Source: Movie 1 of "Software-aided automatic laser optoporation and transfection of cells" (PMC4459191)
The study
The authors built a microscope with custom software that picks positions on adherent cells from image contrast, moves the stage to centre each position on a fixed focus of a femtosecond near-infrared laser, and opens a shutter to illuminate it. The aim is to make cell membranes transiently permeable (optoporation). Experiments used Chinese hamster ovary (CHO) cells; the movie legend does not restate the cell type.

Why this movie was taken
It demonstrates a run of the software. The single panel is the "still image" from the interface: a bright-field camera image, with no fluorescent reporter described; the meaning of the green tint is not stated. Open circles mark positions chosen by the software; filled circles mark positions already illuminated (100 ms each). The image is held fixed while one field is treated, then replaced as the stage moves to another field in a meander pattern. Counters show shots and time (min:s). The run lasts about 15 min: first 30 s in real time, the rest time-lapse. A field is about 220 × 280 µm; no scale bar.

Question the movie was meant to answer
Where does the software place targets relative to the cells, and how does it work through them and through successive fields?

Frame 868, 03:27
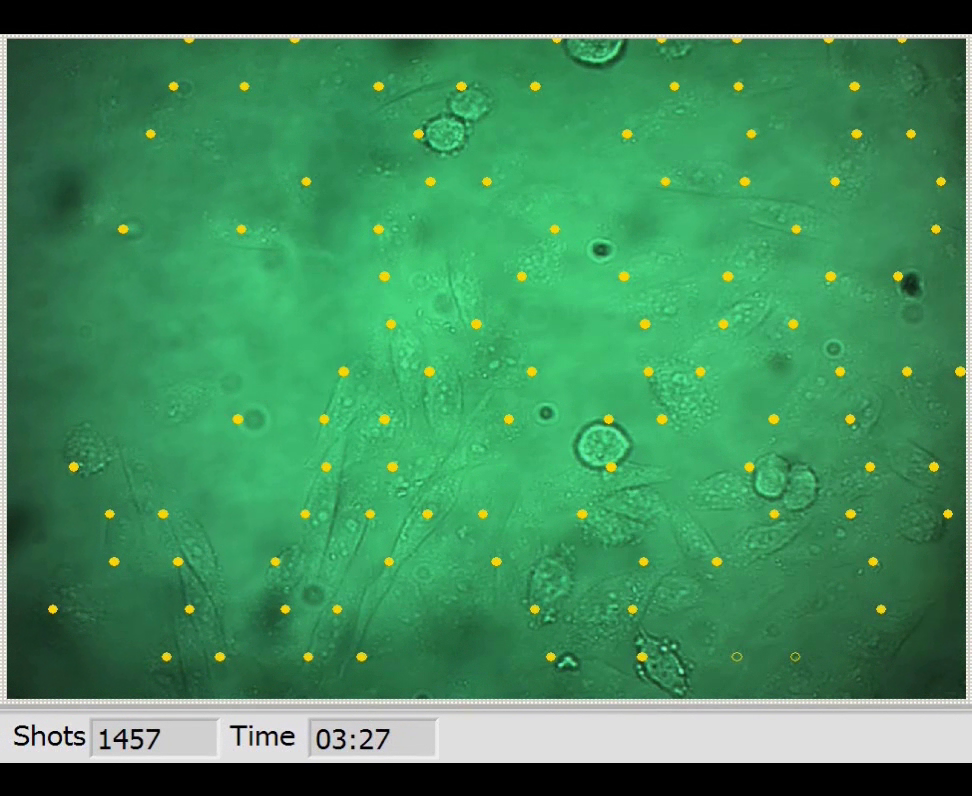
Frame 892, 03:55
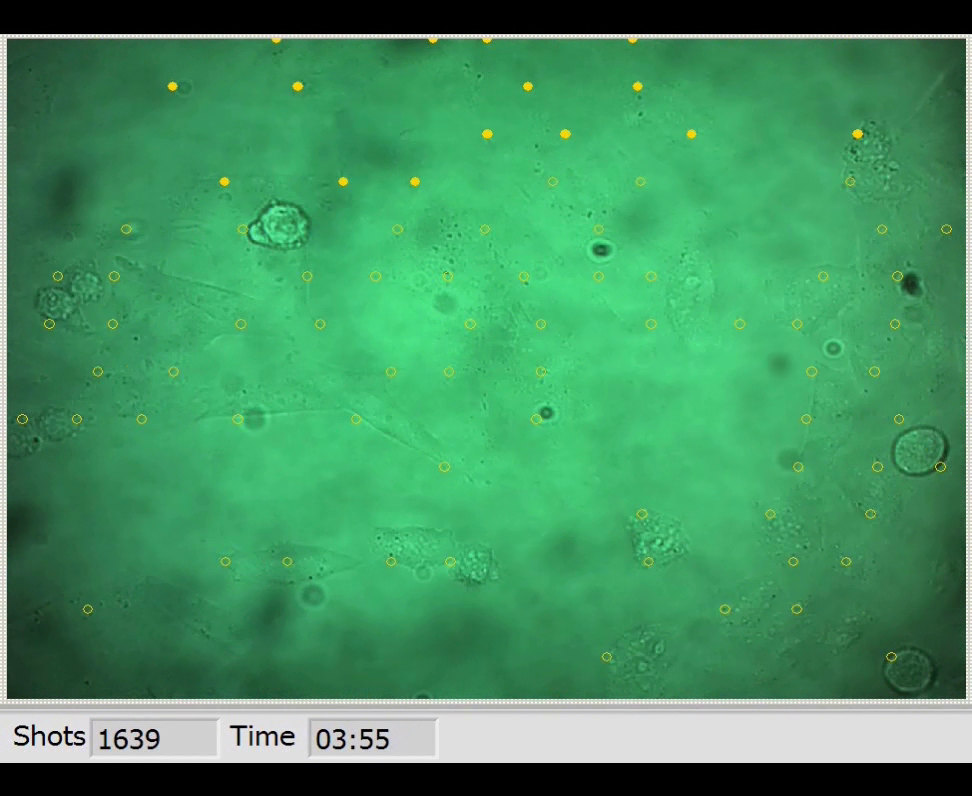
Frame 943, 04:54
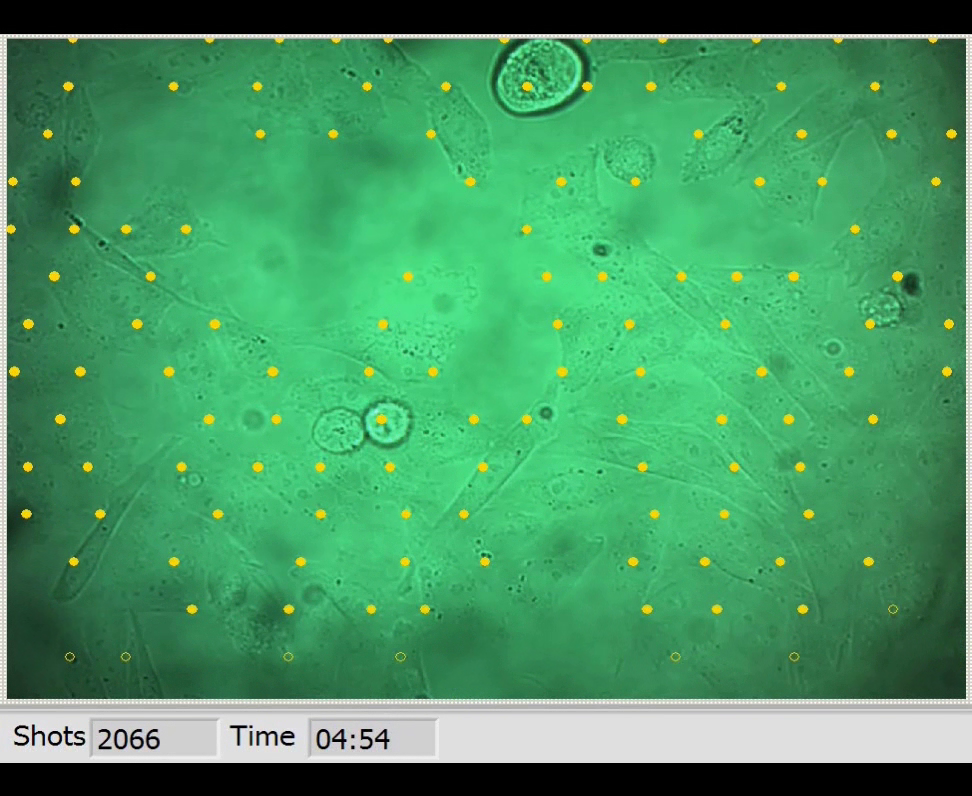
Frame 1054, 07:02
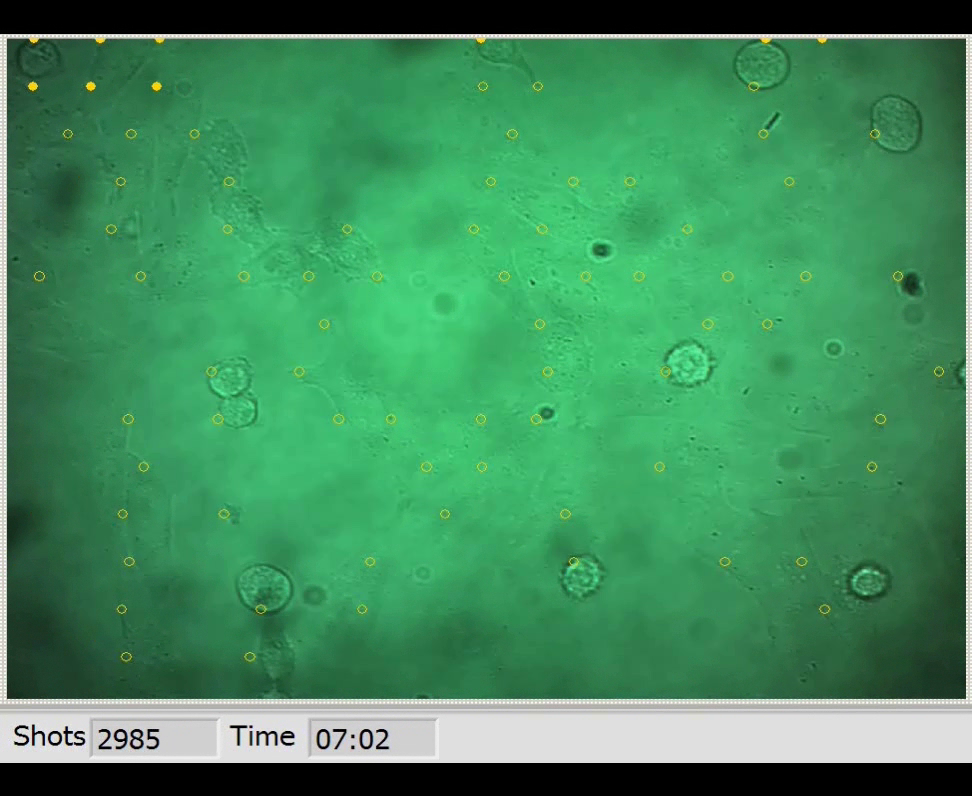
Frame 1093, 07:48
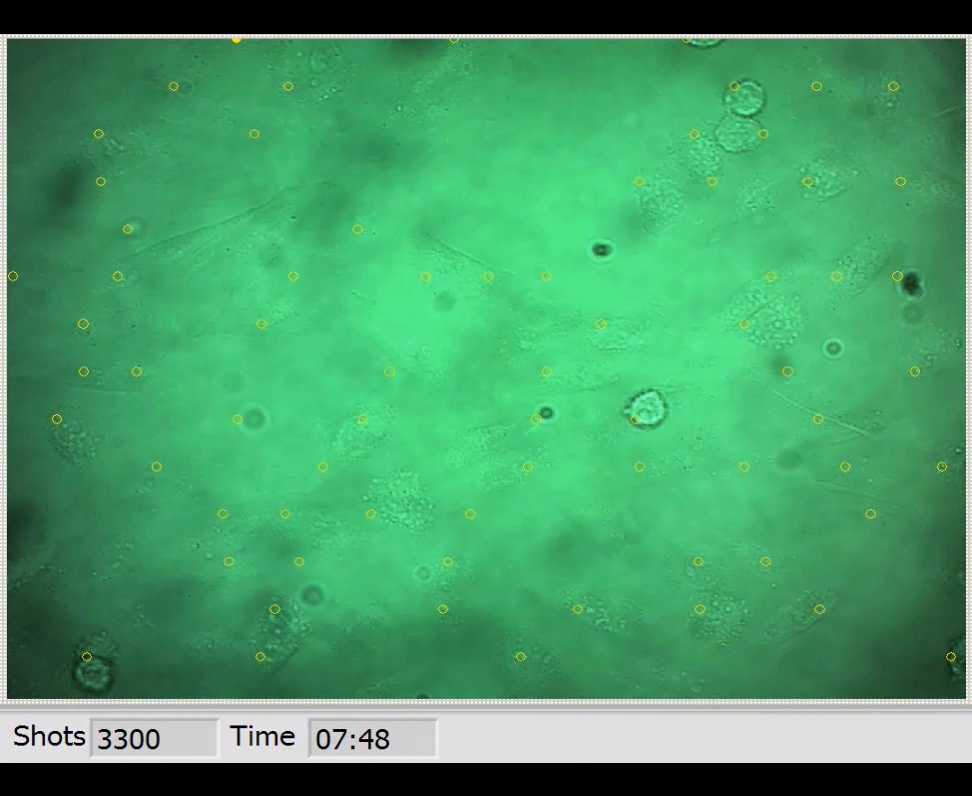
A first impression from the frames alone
Granule contrast flips between dark and bright across the run, so focal height probably changes and is confounded with cell cover as the control on dose. Spread cells show mostly dark granules in one set of fields (about 04:26-06:52, clearest at 06:52, and again about 11:41-12:33). In others they show mostly bright granules or vesicles (02:00, 02:48, 08:33-10:17, 13:43, 14:56). In bright field, small refractile bodies are known to reverse contrast on either side of focus. The runs of similar polarity suggest a tilted dish or focus drift along the meander, although real differences in organelle content are possible. Two consequences follow. The fixed laser focus may lie at different heights relative to the membranes. The link I drew between texture and shot number may also be partly a focus effect, since several dark-granule fields drew dense targets.

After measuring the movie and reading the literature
Granules flip dark to bright as focus wanders
As the microscope steps across one dish, the small bodies inside the cells switch between dark and bright in long runs of neighbouring fields, most likely because the focus slips to either side of the cells; a possible but unproven reading is that the slip depends on the direction of scanning as well as on dish tilt.

What cannot be shown comes first. This movie has no z-stack, stage coordinates or objective reading, and no cell was compared in both states. Defocus, its size and its source are therefore inferred.

Thin living cells absorb little light, so in bright field their granules and nucleoli are seen largely through defocus, and they change between dark and bright on either side of focus (established; measured in PMC3928359). The first reader suspected this in a run of automated laser optoporation.

The observation is right. Of 74 fields, 34 have mainly bright granules, 23 mainly dark and 17 neither. They fall into 8 sign runs, where 20,000 shuffles never gave fewer than 20. Nucleoli reverse with granules in the five displayed fields where they are clear, which argues against organelle content. Outlines look inverted too, but my automatic line score did not confirm that, and texture was faintest at only two of four crossings. A shift of focus remains by far the best reading.

Its cause is less certain. One-way drift is excluded, since time explains none of the variance. Dish tilt is named by the authors. I inferred the meander from texture across row borders; 15 fields per row fitted best, though weakly. In that map the middle columns are bright 7/7, dark 7/7, bright 5/7, dark 7/7 and bright 7/7 in successive rows, alternating with scan direction. A plane explains 43% of variance, plane plus direction 68%, a lagged direction signal 77%. Against this, a static curved surface reaches 65%, the end columns barely depend on direction, the lag was fitted, there are only five rows, and the observed order ranks third of 74 shifts. I therefore hold direction dependence at about even odds. Stage rocking, oil drag and piezo hysteresis are untested possibilities.

The camera and laser share one objective, so an image offset probably means a laser offset, but no poration readout exists for this run. Dark fields drew more targets (94 against 68.5), and so did the leftward middle rows (85 against 57). Targets also track texture cover (rho 0.82), which itself depends on contrast, so focus and cell number cannot be separated.

Movie 2, with three fields, weakly shows both signs. The source reports tilt and height adjustment but, in the passages and Figs 4-6 examined, not this reversal. The optics are ordinary. Scanning one row in both directions with height correction off, with a z-stack at one field, would decide it.

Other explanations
1. Static tilt or a curved/uneven dish only (about 35%). For: tilt is stated in the paper; a quadratic surface reaches 65%; any error in the map would weaken the direction case. Against: opposite polarity in adjacent rows at the same columns, if the map is right.
2. Height correction or refocusing by software or operator (about 10% as main cause). For: 'Auto z' and offset controls exist; plane-fitted correction is described. Whether it was on in Movie 1 is not shown.
3. One-way drift with time (<2%). Against: four main reversals, 0% of variance.
4. Real organelle differences (about 5%). Against: nucleoli reverse too, by eye, and runs follow acquisition order. For: neighbouring fields hold neighbouring cells, and no cell was seen in both states.
5. Overlay, compression or fixed-dust artefact (<2%). Against: masked and divided out; visible in raw frames.
6. Dose claim: unresolved. Dark fields draw more targets (median 94 vs 68.5, P=0.001), dark exceeds bright in 3 of 4 rows that hold both, and in columns 4-10 leftward (dark) rows have 85 against 57 in rightward rows (P=0.0004). Against a focus effect: targets track texture cover (rho 0.82), and with cover in the regression the gap is about 6 targets. But cover is itself contrast-based and may absorb the effect. My circle count totals 5749, below the 6247 shown at 14:56, so targets are undercounted by about 8%.

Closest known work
Nearest for the setting: PMC4459191 (source, opened): names tilt and height correction for this instrument; does not report polarity reversal or its run structure in the passages read. Nearest for the optics: PMC3928359 (opened): phase objects in bright field are least visible at focus and change sign with defocus; beads, microtubules and bacteria, not a targeting run. PMC3922779 (opened): uses focal-stack changes in cell appearance for segmentation; no laser. Not opened: PMC6849568 (cell counting by a phase-contrast method that emulates defocused bright-field contrast) and PMC3828288 (photoporation of plant cells). What is left as new: the ordered dark/bright runs in this one movie and the possible direction dependence. Searches 27, 28, 29, 34, 35 and 39 found no match; they are word searches of titles and abstracts in an open subset.

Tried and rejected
Spot counts at a low threshold gave a compressed index. The automatic line-polarity score came out against outline inversion (rho +0.53); it may mix granule rows and ridge side-lobes, but that was not tested. Registration of consecutive fields and stacked seams by pixel correlation was near null or inconclusive. Texture profiles across seams favoured 15 fields per row. Within-field left-right gradients were noisy (mean left minus right -0.16). Shifted series: two shifts, 3-4 fields away, beat the observed order for plane plus direction. Core brightness against polarity was not interpretable. Faint texture as a marker of focus crossing was dropped: it holds at 2 of 4 crossings and also occurs elsewhere.

